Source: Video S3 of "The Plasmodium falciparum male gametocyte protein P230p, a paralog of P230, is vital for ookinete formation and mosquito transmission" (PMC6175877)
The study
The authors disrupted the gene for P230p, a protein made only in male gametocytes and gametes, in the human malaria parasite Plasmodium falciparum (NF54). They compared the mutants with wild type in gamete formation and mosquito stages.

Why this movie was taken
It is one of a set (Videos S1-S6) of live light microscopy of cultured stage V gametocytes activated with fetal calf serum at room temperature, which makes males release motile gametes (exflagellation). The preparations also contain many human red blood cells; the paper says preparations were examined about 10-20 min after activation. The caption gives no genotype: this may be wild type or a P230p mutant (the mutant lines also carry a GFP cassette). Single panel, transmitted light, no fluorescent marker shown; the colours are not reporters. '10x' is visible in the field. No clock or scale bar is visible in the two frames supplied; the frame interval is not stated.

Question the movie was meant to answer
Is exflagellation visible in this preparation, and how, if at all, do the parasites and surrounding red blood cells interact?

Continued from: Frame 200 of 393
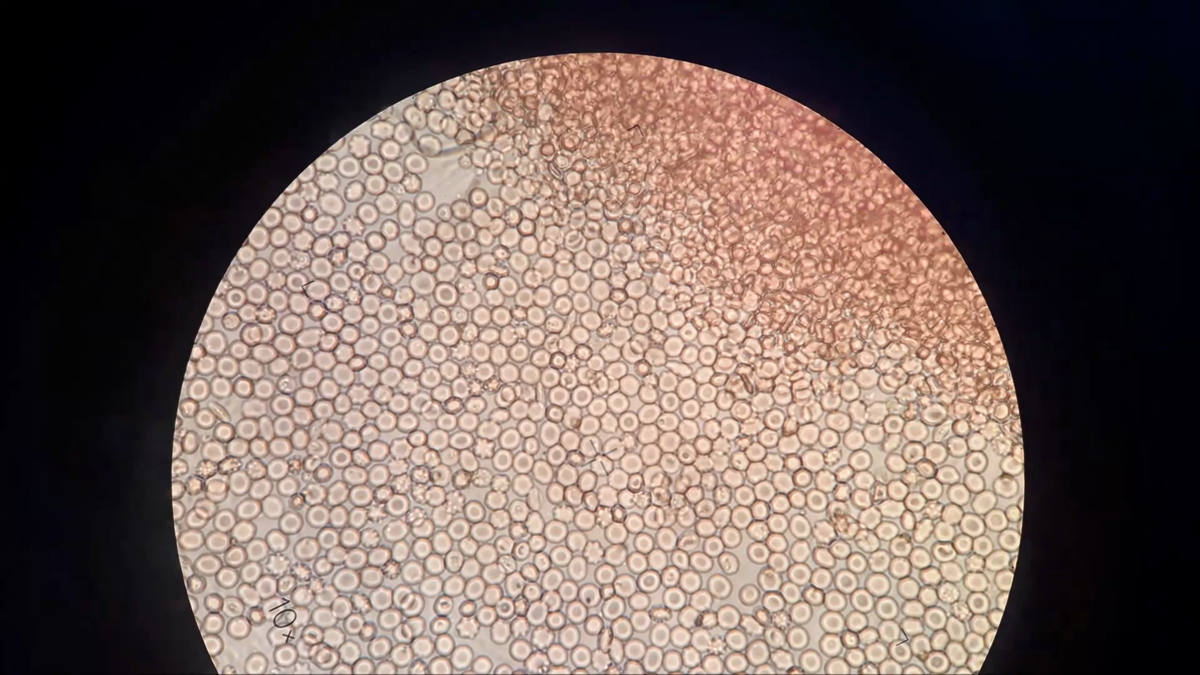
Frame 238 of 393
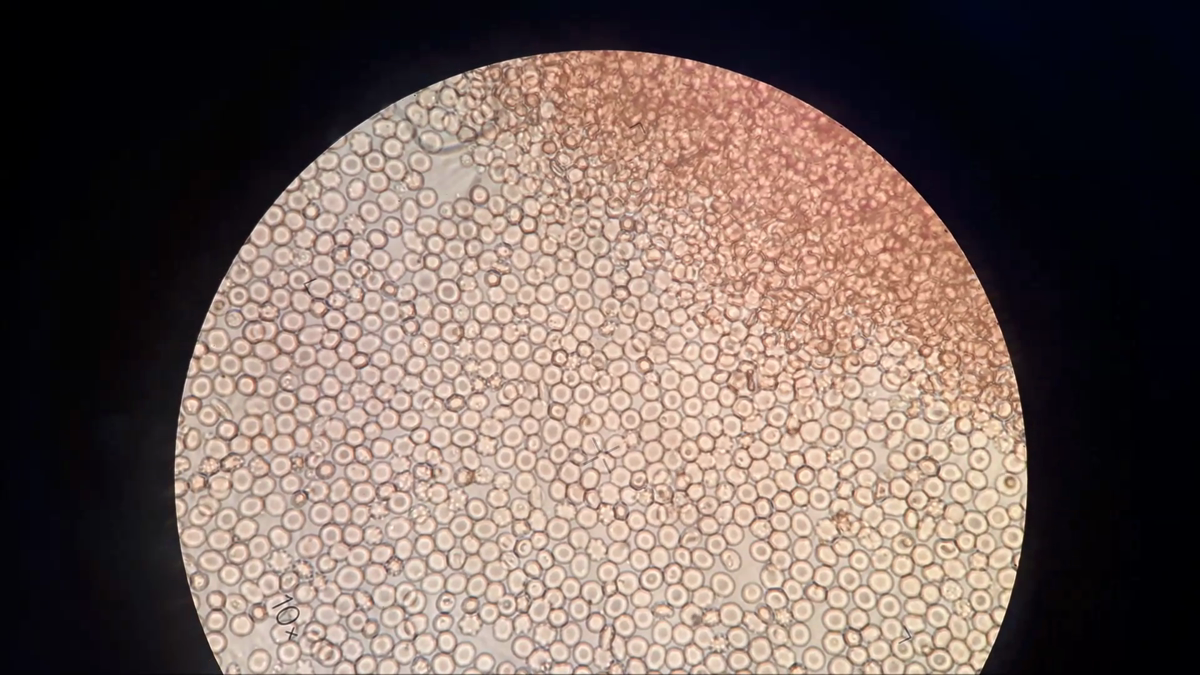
Another dark body comes onto a disc at the edge of the field, where none lay at the start of the interval, so these bodies are not fixed parts of the sheet. The one lodged by the echinocyte moves onto the neighbouring disc, the one in the looser group advances nearly half a red cell, and the one at the far edge of the field passes from the rim of its disc back over the face. The discs they cross keep their positions.

At the pile's margin the edge-on red cell turns from its slant to nearly upright, with the small dark body still at its foot. A reversal of tilt next to a moving body modestly favours a pull by attached gametes over passive settling. No rosette forms, so even here the contact involves one or two red cells.

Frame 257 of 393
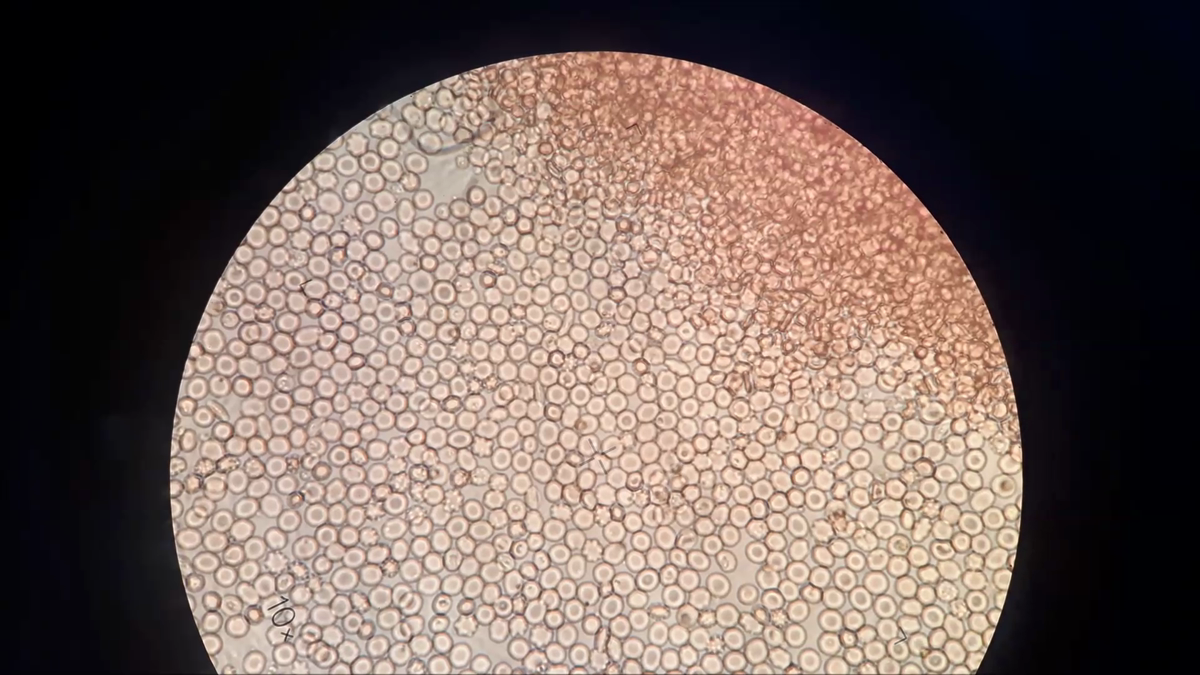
The dark bodies keep moving over the settled sheet. The one below the pile leaves the end of its oval red cell for the gap beside the next disc, and another crosses about a third of the disc it lies on. The newly arrived body at the field's edge shifts over its disc. Because the discs underneath do not follow, any gametes on these bodies are not holding them.

Where the pile meets the monolayer, the edge-on cell changes slant only slightly, with no further turn, so activity at the pile has quietened while the bodies in the monolayer have not. Exflagellation remains the best explanation for so many separately moving bodies, but it stays an inference, because no microgamete can be seen.

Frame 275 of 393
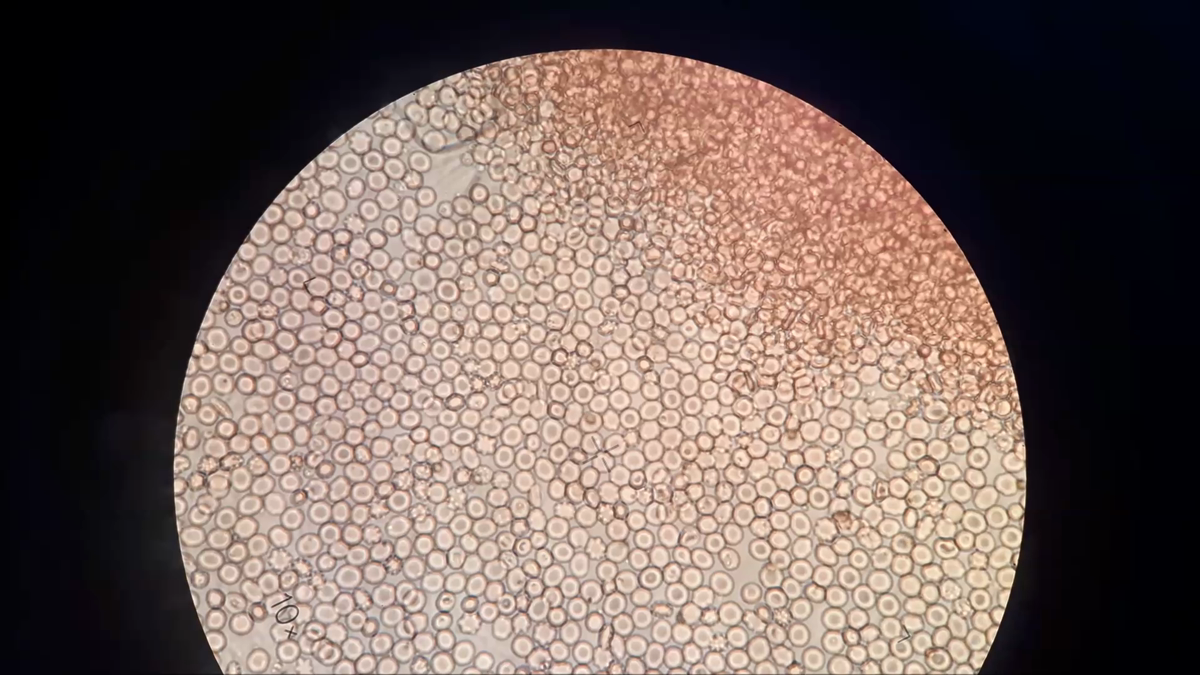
The body below the pile passes from the gap onto the face of the next disc and back to the cleft between that disc and the oval cell, within 18 frames. It is visible as a compact, dark body on the pale disc, and neither red cell moves as it crosses. Other bodies travel too: the one near the field's edge goes from the middle of its disc to the rim, half a red cell away, and another slips into the gap beside its disc. Such back-and-forth travel over unresponsive cells fits males whose gametes beat without binding.

At the pile's margin the edge-on cell shifts slightly, and a dark, rounded cell among the overlapping cells stays where it was from the start of the interval. That one behaves like a settled red cell, unlike the roaming bodies. No rosette forms.

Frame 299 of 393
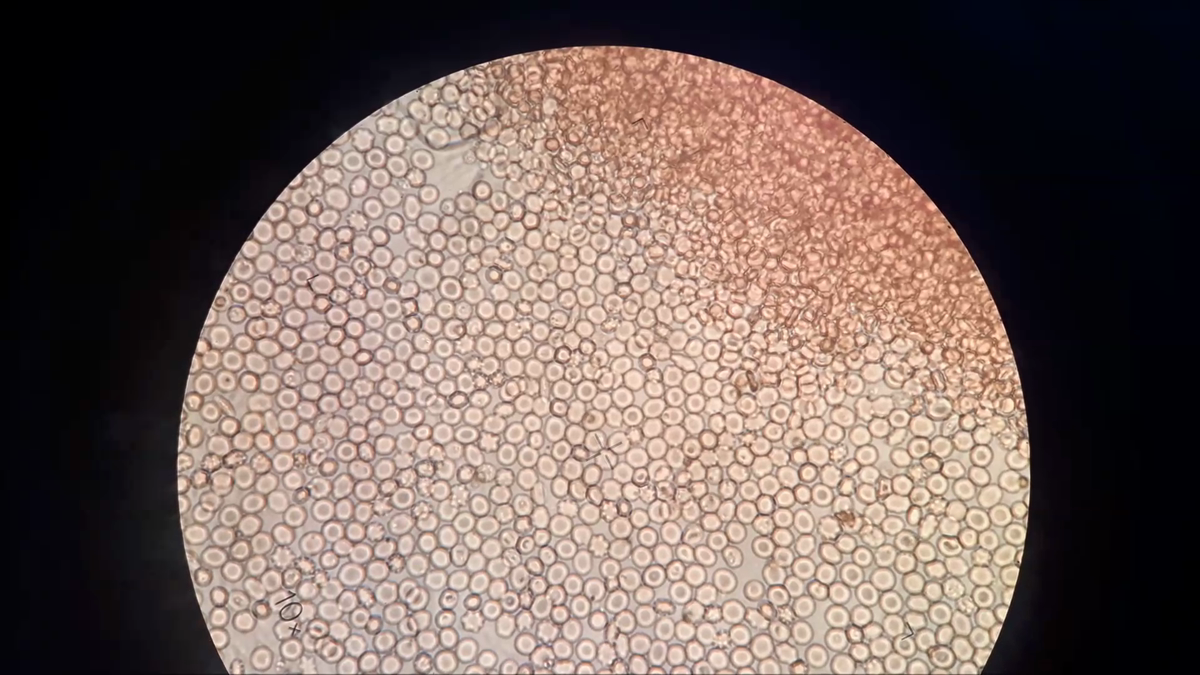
The body below the pile now moves fully onto the next disc, half a red cell from where it was, so it is working its way into the monolayer from one red cell to the next. The discs around it keep their places. In the compact clump the body shifts by about a quarter of a red cell and the clump darkens around it, while other bodies jostle over or beside single discs.

At the pile's margin the edge-on cell leans again, and the small dark body beside it appears over the face of the adjoining disc. The body and the tilting cell change together, which fits a male tugging on this one cell, although each could also be moving on its own. The dark, rounded cell farther along stays put, as a settled red cell would, and no red cells are being gathered.

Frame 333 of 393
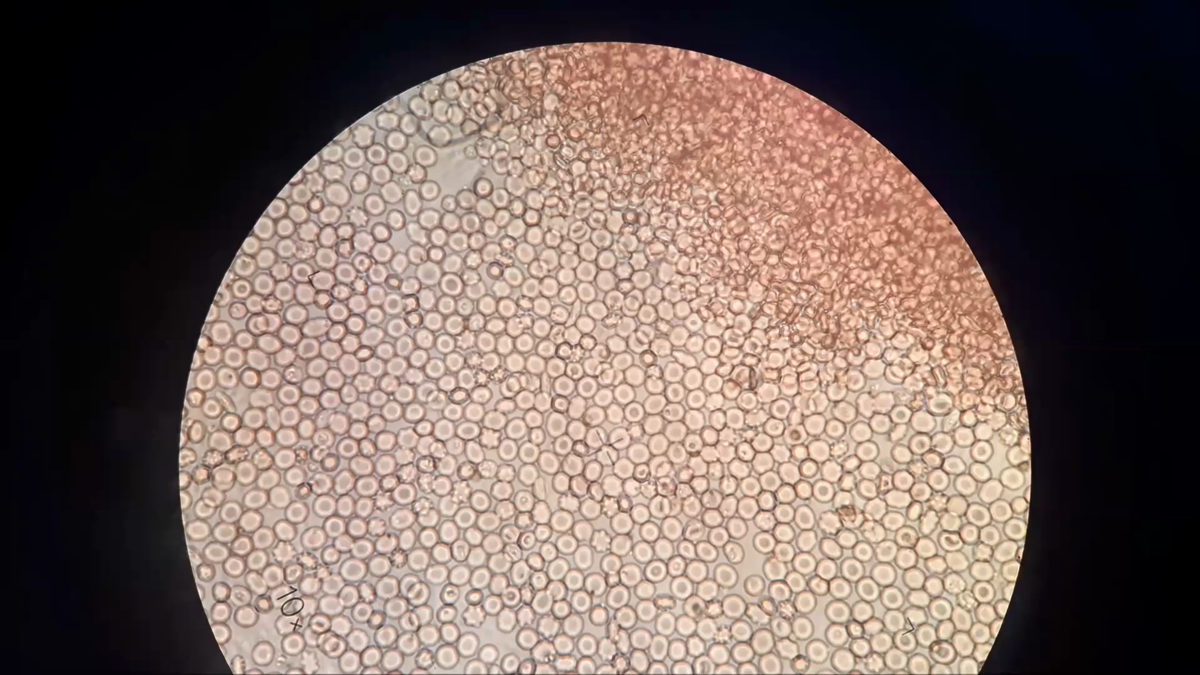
Several bodies move on by a third to half of a red cell while the monolayer stays still. The one near the field's edge climbs from the side of its disc to the opposite rim, another leaves a gap to lie over its disc again, and the body from the looser group reaches the rim of the next disc. The one that came from the pile remains over the disc it climbed onto, moving about on its face.

Where the pile meets the monolayer, the edge-on red cell swings from its lean back to nearly upright, close to the small dark body. This repeated tilting marks the site where red cells most plausibly respond to an active male. The compact clump keeps its place and does not grow, and no rosette forms anywhere in the sheet.

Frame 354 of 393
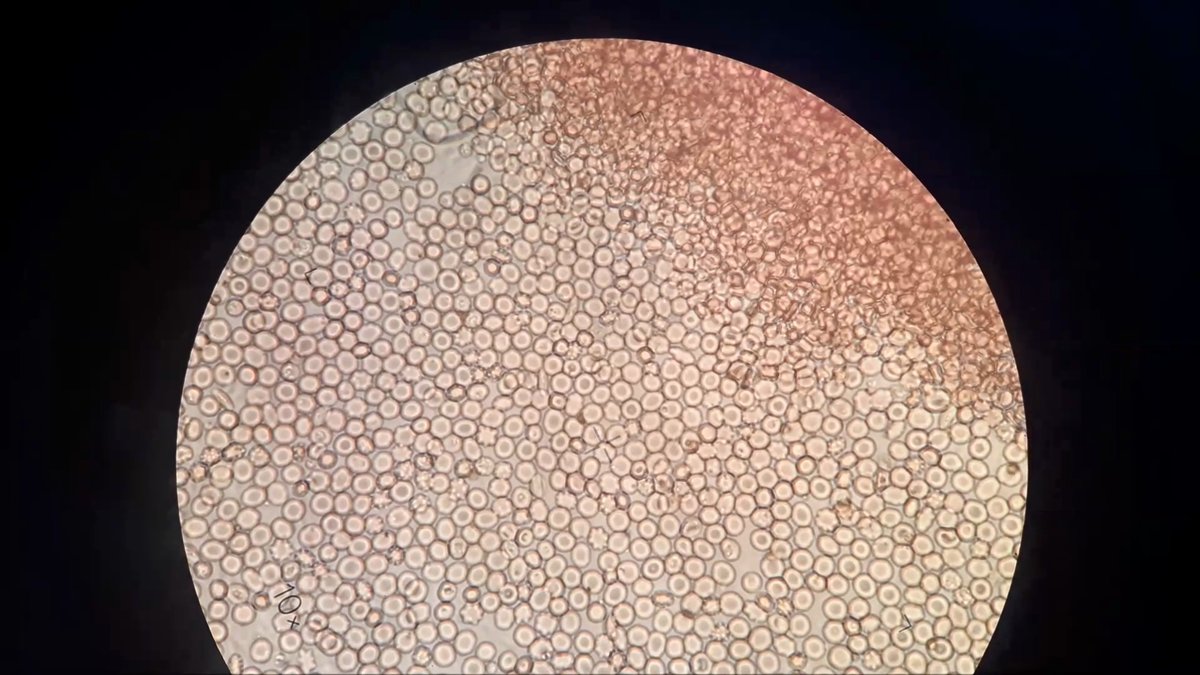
The dark bodies remain as active as before. The body that came from the pile crosses the face of its disc to the far edge, the one near the field's edge comes back over its disc, and a third goes from the middle of a disc to its lower rim, close to half a red cell. Each passes over a disc that does not move. At the opposite edge of the field, the body that arrived earlier is leaving its disc.

The edge-on red cell at the pile's margin leans over again, with a dark body at its foot. In the compact clump, the body lies toward the adjoining disc and the clump looks paler where the body no longer covers it. The change belongs to that spot, so it reports the body's movement, and a focus change is not needed to explain it.

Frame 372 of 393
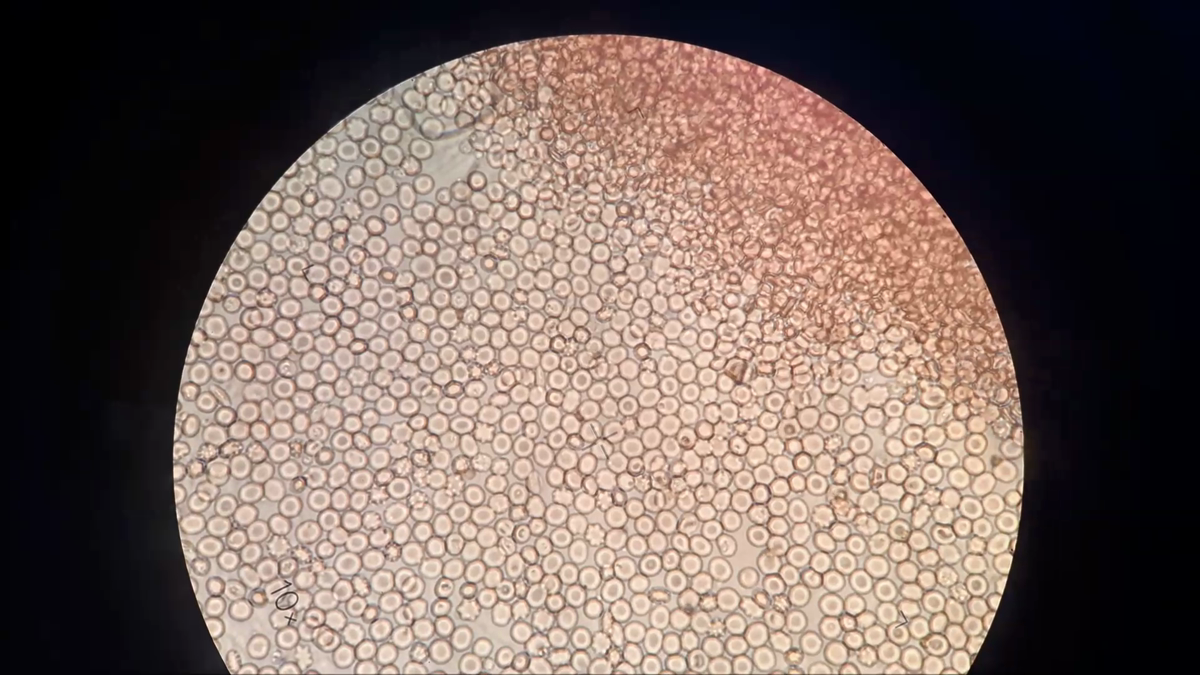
The body in the compact clump has now moved onto the adjoining disc, where it stands out as a separate round body, and the clump it left is paler. So part of that clump's darkness was the roaming body, and the red cells it leaves behind do not follow it. The body that came from the pile returns to the middle of its disc, and the one near the field's edge crosses to the opposite rim, about two-thirds of a red cell.

Where the pile meets the monolayer, the edge-on red cell and its partner turn into a dark wedge, with a dark body at its tip. This is the best candidate for gametes pulling on red cells, and it still involves only one or two. Everywhere else the bodies come and go over single discs, which suggests that they are mobile but bind red cells weakly or not at all.

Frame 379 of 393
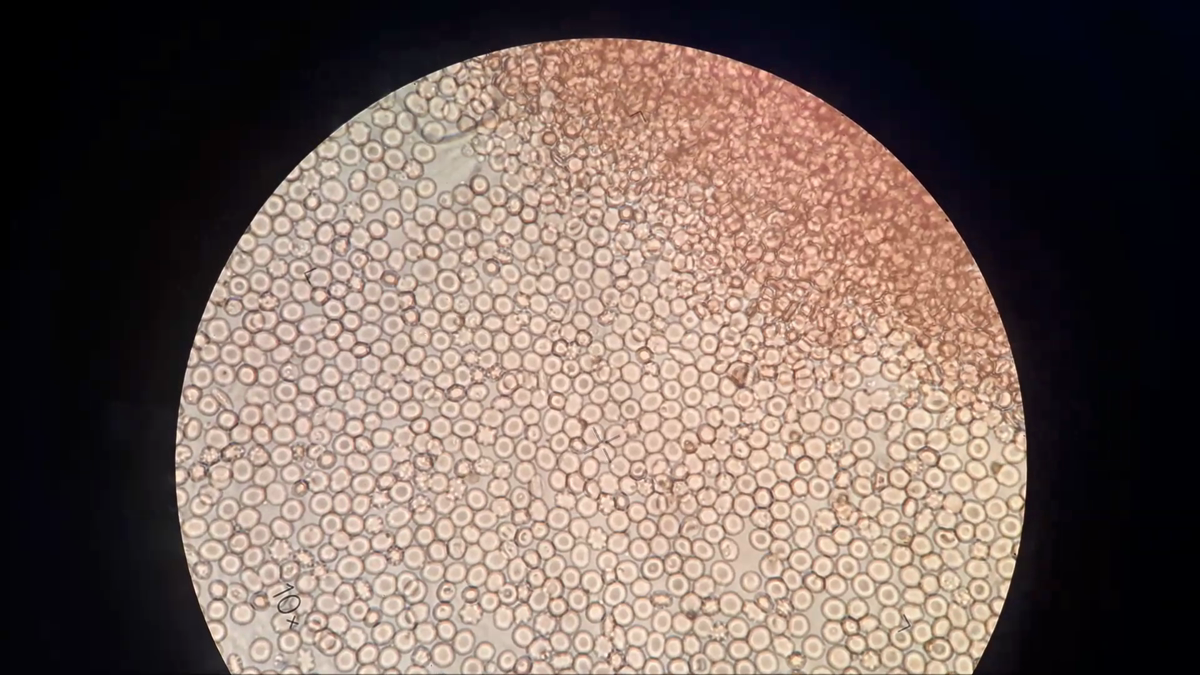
The body that came from the pile keeps moving, going from the middle of its disc toward the far rim over just seven frames, and it is the most active spot in the field. Bodies in the gaps nearby jostle by smaller amounts. The disc under the moving body holds its outline and its place, so the body is sliding over the red cell without dragging it.

In the monolayer away from the bodies, discs, echinocytes and the slender cell stay unchanged, and the slender cell is still elongated, with no sign of a gametocyte rounding up. The wedge of tilted red cells at the pile's margin keeps roughly its shape. Short rests like this at one site and vigorous movement at another suggest separate sources of motion, as independent males would provide, and argue against a general current.

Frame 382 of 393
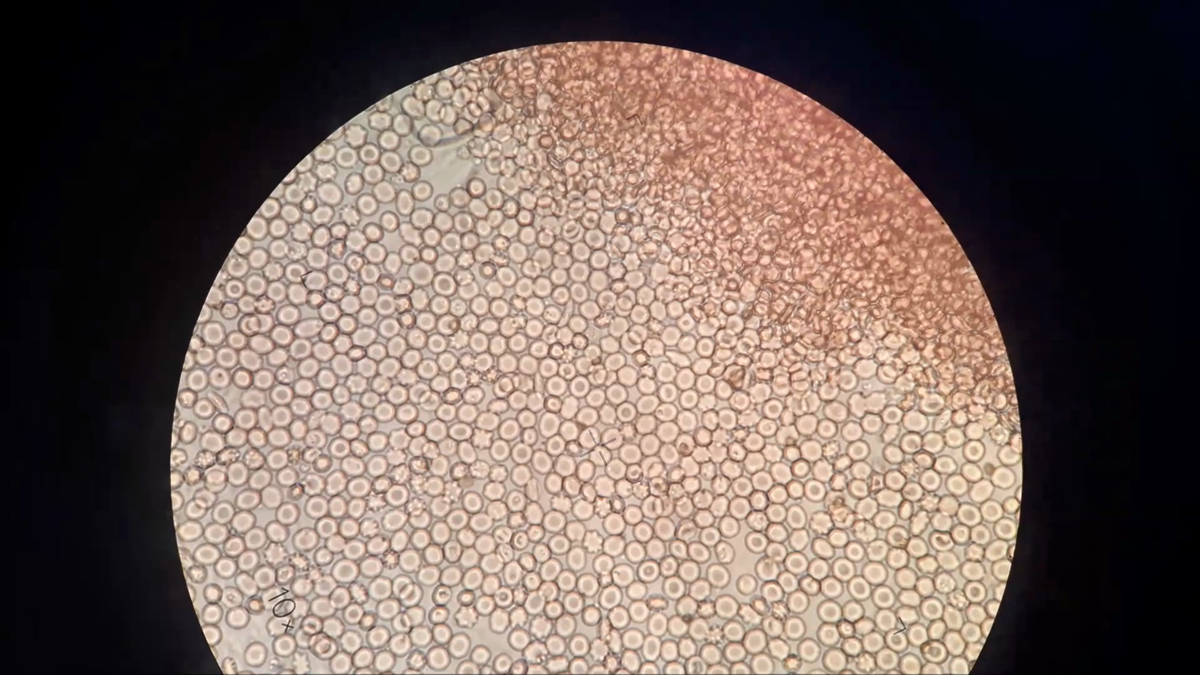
Over these three frames the body that came from the pile edges farther toward the rim of its disc, and the other bodies hold nearly the same places. The one that left the compact clump stays over the adjoining disc. No red cell moves with them.

Where the pile meets the monolayer, the wedge of tilted red cells becomes a little paler, as a small turn toward flat would make it, because light would cross less hemoglobin. The interval is too short to separate such a turn from frame-to-frame fluctuation. It neither strengthens nor weakens the case for males at work.

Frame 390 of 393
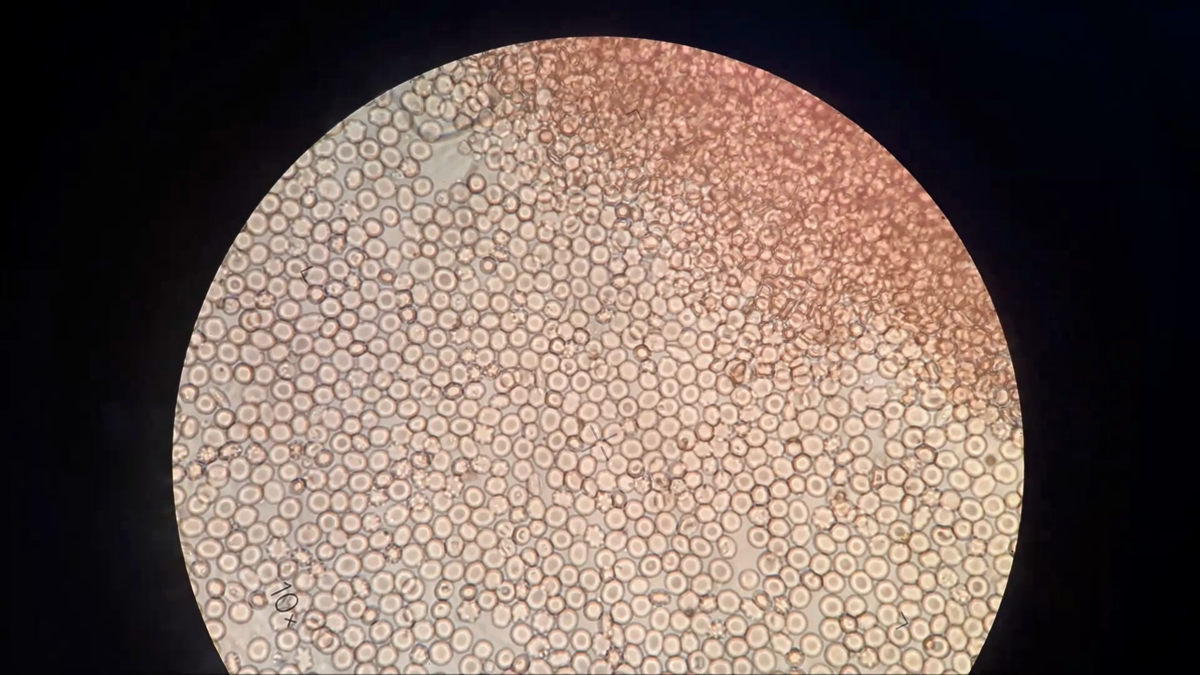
The body that came from the pile slides off the far rim of its disc and drops into the gap beyond, so it has passed right over a red cell and left that cell where it was. Such a crossing argues against firm binding between this body, or any gametes on it, and red cells. The body near the field's edge now lies clear of its disc in open fluid, and its compact, dark outline can be seen apart from any red cell.

At the pile's margin the tilted red cells change shape a little and keep their place, and no neighbours join them. The slender cell and the echinocytes are unchanged. Activated males moving freely among red cells explain this best, though the missing clock and unresolved gametes leave passive motion of debris as a possibility.

